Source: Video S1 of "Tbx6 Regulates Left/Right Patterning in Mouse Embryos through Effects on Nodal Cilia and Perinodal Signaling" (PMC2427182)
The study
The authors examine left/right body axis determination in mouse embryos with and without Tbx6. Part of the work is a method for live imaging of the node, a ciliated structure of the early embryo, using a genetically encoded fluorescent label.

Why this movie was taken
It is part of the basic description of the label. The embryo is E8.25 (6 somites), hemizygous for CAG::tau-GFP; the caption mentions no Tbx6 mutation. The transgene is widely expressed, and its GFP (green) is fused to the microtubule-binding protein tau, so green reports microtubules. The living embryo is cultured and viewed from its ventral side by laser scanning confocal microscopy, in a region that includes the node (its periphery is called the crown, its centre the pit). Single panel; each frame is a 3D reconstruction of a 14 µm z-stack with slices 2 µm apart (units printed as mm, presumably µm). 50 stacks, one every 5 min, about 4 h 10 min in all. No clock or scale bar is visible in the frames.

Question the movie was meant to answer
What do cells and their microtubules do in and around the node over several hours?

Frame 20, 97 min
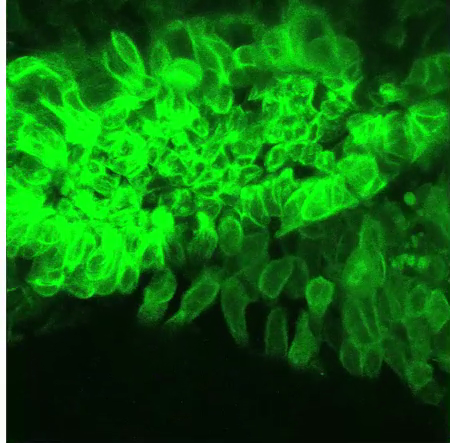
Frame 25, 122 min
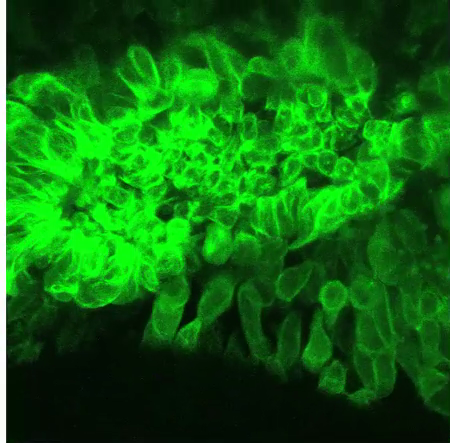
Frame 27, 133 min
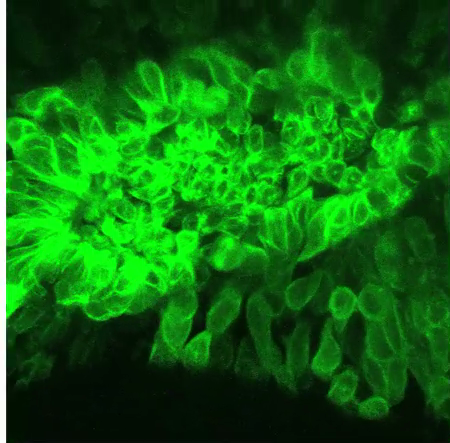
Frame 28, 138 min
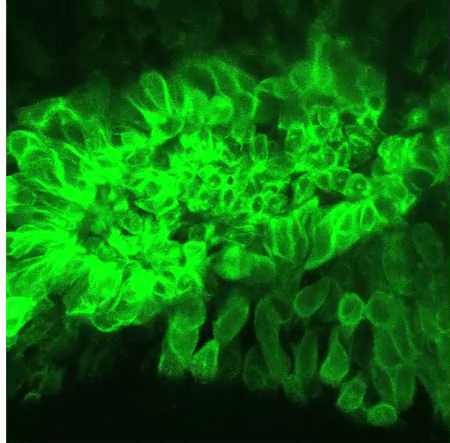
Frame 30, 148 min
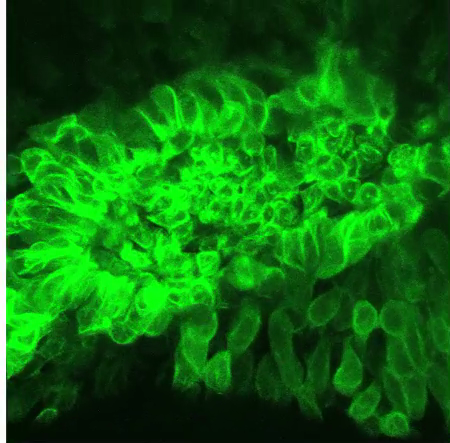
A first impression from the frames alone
A crown cell divides in the plane of the intact ring, its furrow opens from the basal side, and both daughters stay at the pit edge. Seen: rounding beside the pit by 82 min, a spindle bar parallel to the pit edge from 97 min, a cleft opening basally at 133 min while the lobes stay joined near the pit, and two daughters in the crown by 143-148 min. Established: many epithelia round up apically and furrow from basal to apical, which keeps junctions intact. Inference: the flow-sensing crown can add cells without breaking its ring while left-right signalling is under way, and a mitotic crown cell may temporarily lose its sensory cilium.

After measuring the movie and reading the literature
A node-rim cell divides within its ring
In one living mouse embryo, one cell in the rim of the left-right organiser rounded up and divided side by side along the rim, leaving both daughters there; the authors' caption already says rim cells divide, and another dividing cell near the opposite rim did not follow the same orientation.

What could not be tested comes first: this movie has no junction, nuclear or cilium marker and each frame flattens 14 um, so an unbroken ring, apical contact and cilium loss remain untested. The evidence is one cell in one embryo.

That cell does divide as the first reader saw. It rounds up beside the pit by 71-82 min. A bright microtubule bar swings from oblique to nearly parallel with the pit edge and resolves into two lobes with a dimmer middle, as a metaphase spindle would. From 128 min a cleft opens midway: the basal side of the cleavage line falls from 0.88-1.03 of the flanking lobes to 0.55-0.74, while the pit side brightens to 1.06-1.20. Two daughters stand side by side, both reaching the pit line for about 75 min as measured and apparently longer by eye.

The best reading is routine planar epithelial mitosis. The basal-first furrow is less secure, about 65%. Shifting the line by 3 px brings the basal ratio up to 0.82-0.91, within the pre-furrow range, and spindle microtubules could mask an apical furrow. In its favour, the mesoderm cell in the same movie shows a two-sided furrow finished within about one frame, so such a furrow would be visible, at least in dim surroundings.

It is not a rule for the crown. Of two rim-region mitoses with a readable spindle, one follows this pattern. The other, near the lower rim, has its spindle at 84-109 degrees in frames 28-38, roughly across the rim, and cleaves from one side, apparently incompletely; its layer is uncertain. An earlier upper-rim event ends in two side-by-side cells but is too saturated to measure.

The functional inference is weak. The embryo starts at 6 somites, after the 0-4 somite stages at which the paper measures perinodal calcium. Crown cells also supply notochord and hindgut, reason enough to divide.

The source caption already says several crown cells divide; Fig 7D-G shows this field but marks a mesoderm cell, and Fig 8 concerns cilia. Published BrdU labelling and a cycling organiser cluster agree that such cells cycle. What remains is the geometry of one division that fits the standard epithelial rule. Fixed nodes stained for spindle, junctions and cilia, scored by side and position, would test whether orientation varies round the rim.

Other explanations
1. One-sided cleft from projection: overlying cells, or bright central-spindle/midbody microtubules, hide an apical furrow. FOR: 14 um projection, bright pit-side background, placement-sensitive ratio. AGAINST: basal fall and apical rise coincide at frame 26, and a two-sided furrow is visible in the mesoderm control. About 30%.
2. Cell under or over the crown. FOR: it emerges as bright covering material fades near frame 14. AGAINST: daughters become columnar cells reaching the pit line. About 10%.
3. Neighbours separating, or a dying cell. AGAINST: two-lobed spindle and two lasting daughters. Under 3%.
4. Mitosis slowed by culture or light. FOR: spindle visible about 40 min here (frames 18-25) and about 60 min in the lower cell, which still looks incompletely cleaved at frame 50. AGAINST: the mesoderm cell cleaves quickly at frames 22-23. About 20%.
5. Rim growth during flow sensing (the reader's inference). Untested and poorly timed: the embryo starts at 6 somites, whereas the paper measures perinodal calcium at 0-4 somites and describes lateral-plate Nodal at 2-6. Crown descendants enter notochord and hindgut, a simpler use.

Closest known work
NEAREST: PMC2427182 (source, opened): same movie, caption reports crown divisions. Left as new: spindle angle, side of the cleft and daughter position for one cell.
PMC6340148 (opened at passages): crown at early somite stages is a mixture of BrdU-labelled and unlabelled cells; cites Bellomo 1996 for a slow-dividing or quiescent ventral node; crown descendants enter notochord and dorsal hindgut. Same: crown cells cycle. Differs: fixed, no mitotic geometry.
PMC10314903 (opened at passages): mitosis-enriched subcluster of the mouse organiser at 0-1 somites; no imaging of division.
PMC3785970 (abstract; opened at passages): epithelial spindles lie perpendicular to the apical-basal axis so both daughters stay; the rule this cell fits.
PMC8854694 (opened at passages): mouse epiblast daughters re-span the epithelium after division; other tissue.
PMC12148018 (opened at passages): live mitotic map of zebrafish Kupffer's vesicle; other species.
PMC10247533 (opened at passages): rosettes building the node surface; no crown division geometry in the passages returned.
PMC2593123: tried, not available. Basal-to-apical furrowing is established knowledge; no paper measuring it was opened.

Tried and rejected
Automatic basal-edge tracing across the cell failed where a neighbour's wall meets the outline; replaced by cleavage-line/lobe profiles, then tested against pre-furrow frames and 3 px shifts, where the upper range overlaps the null. Spindle angles at 85-90% thresholds were unstable in frames 22-25 (one half-spindle isolated); 80% used. A 100 min claim of pit contact was shortened to about 75 min measured, because the dip measure fails at frames 47-50. A round cell at the upper right rim (frames 25-47) showed no clear spindle and was not counted. Left/right comparison not attempted: too few events.

